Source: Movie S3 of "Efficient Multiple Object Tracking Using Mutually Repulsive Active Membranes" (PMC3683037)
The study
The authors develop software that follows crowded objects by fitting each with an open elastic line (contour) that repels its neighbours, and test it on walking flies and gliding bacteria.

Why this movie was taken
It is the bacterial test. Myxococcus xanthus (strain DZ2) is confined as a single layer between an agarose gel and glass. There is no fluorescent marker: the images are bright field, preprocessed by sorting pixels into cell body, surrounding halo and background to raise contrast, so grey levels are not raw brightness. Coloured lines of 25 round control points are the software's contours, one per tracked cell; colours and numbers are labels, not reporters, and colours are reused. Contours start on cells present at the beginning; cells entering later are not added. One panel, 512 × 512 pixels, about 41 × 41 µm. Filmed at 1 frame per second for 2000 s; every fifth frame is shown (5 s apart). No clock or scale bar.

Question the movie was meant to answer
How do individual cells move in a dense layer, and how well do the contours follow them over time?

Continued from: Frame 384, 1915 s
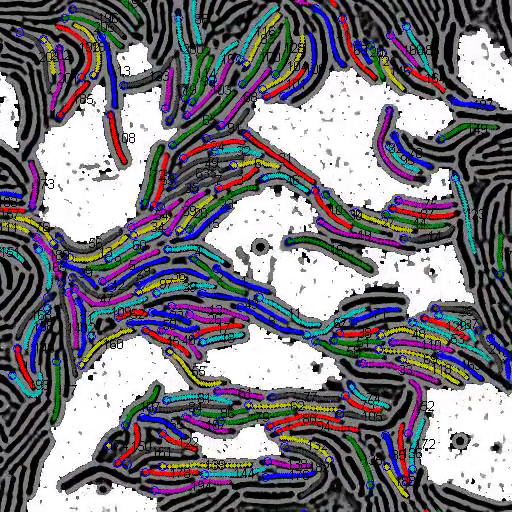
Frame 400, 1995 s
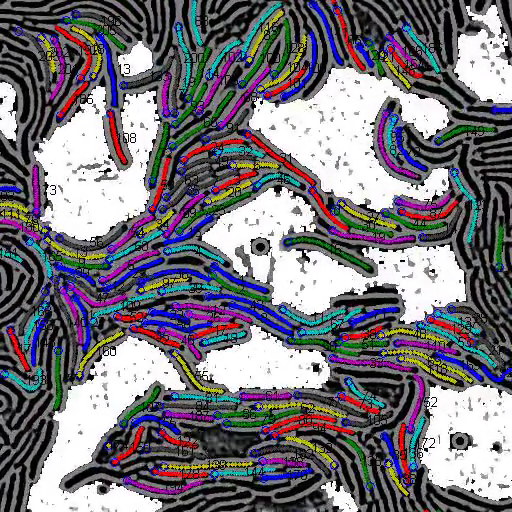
The waist bridge thickens because cells keep arriving from both sides. Cell 11 slides about 2 µm farther into the right-hand raft, while 33 and a tracked cell beneath 67 advance 2–2.5 µm the other way (up to about 1.9 µm/min), narrowing the gap below. Cell 8 draws back about 1 µm as 11 passes it, so contact holds the bridge together without locking its members.

In the lower raft, 61 and 77 glide about 2 µm right and 77's leading end bends down toward 105, while 187 continues nearly 2 µm left. Individually set MglA/MglB polarity remains the simplest explanation. On the arch's left leg, a cell glides about 2 µm past its almost still neighbour. Cells 108 and 113 hardly move, now tip to tip.

The enclosed pocket below 187 turns mottled, clears and turns mottled again without opening, so its texture reflects pixel classification and is at most a weak sign of enclosure.

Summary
*Myxococcus xanthus* cells act as flexible, self-propelled rods. From other work, MglA and MglB set a leading pole, Agl-Glt complexes and pili drive it, and Frz switches it; none is visible here. Moving cells mostly glided at 1.5–3 µm/min and bent where they met neighbours. They slid past one another in rafts that kept a connected network around cell-free gaps. By 170 s cells threaded junctions. From 275 to 530 s, 20 and 54 backed out without turning round, and by 840 s both had turned back again. The waist ran as a two-way lane from 740 s.

Links broke and re-formed as individuals came and went: the left bridge parted near 935 s, when 89 glided on into the left raft as 54 turned away, and was remade by 1090 s. The waist parted near 1780 s and was rebuilt by 1915 s. By 1995 s the upper-right column had broken and its gaps had merged, while the central gap persisted. Of the hanging pair only 108 stayed put; 113 slid down about 2 µm by 600 s, then climbed about 6 µm, ending tip to tip with it. Cell 174 lost its rod shape: one pole ballooned at 565 s and by 740 s the cell was a pale oval about 2 µm wide.

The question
The movie answers it partly. It shows clearly how cells move: lengthwise, intermittently, often past antiparallel neighbours, with contact steering them. Opposing runs at 740 and 1280 s and the retreats of 20 and 54 at 450–625 s show this best. It cannot show which engine acts, or separate every reversal from a push or pull.

The contours follow many cells closely through sharp bends and crowding. Cell 89 can be followed moving into the left raft, stopping, reversing near 1075 s and crossing back toward the arch over about 5 min; still cells such as 108 are easier. Identity becomes doubtful in tight packing (20 near 1090 s) and at borders (184 near 1190 s), and 174's contour collapsed to a point from about 660 s as the cell swelled. Unmarked cells are numerous by 1995 s, partly because entrants were never added. I have not measured tracking error. Mottled gaps are cell-free: the texture is pixel classification, commonest in small pockets.

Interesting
1. One cell failed while its neighbours kept gliding. Cell 174's free pole swelled within about 5 s and the rest of the body followed over minutes, like a local wall failure. A similar pale round body beside 109 was there from the start. The shape change is clear, the cause unknown: compression, wall damage or a toxin from a neighbour could do it. A membrane-permeability dye and a cell-wall label, at different gel pressures, would separate these.

2. Some cells barely move for the whole movie beside gliding neighbours, such as 108 and 107. They may have idle engines, strong adhesion or be dead. Viability dye and labelled AglZ or MglA would tell.

3. Touching cells seem to reverse on different schedules. Cell 20 turned back after about 7–8 min and 54 after roughly 5 min, whereas 160 held its heading from about 625 to 1090 s. Reported reversals average about 10 min but are stochastic [PMC11754464]. Independent Frz clocks could explain this, or contact could reset them. I am moderately sure, since identities sometimes blur. MglA and MglB reporters and *frz* mutants, tracked in layers of different density, would test it.

4. Cells often round raft edges rather than crossing open gaps, as 20, 92 and 76 did, so the network outlasts its links. Between gel and glass, *M. xanthus* is known to press furrows lined with matrix that guide followers [PMC4881031]; slime, pili or trapped liquid could also act. The pattern is fairly clear but unquantified. Compare *pilA* mutants, stain matrix, and vary gel stiffness.

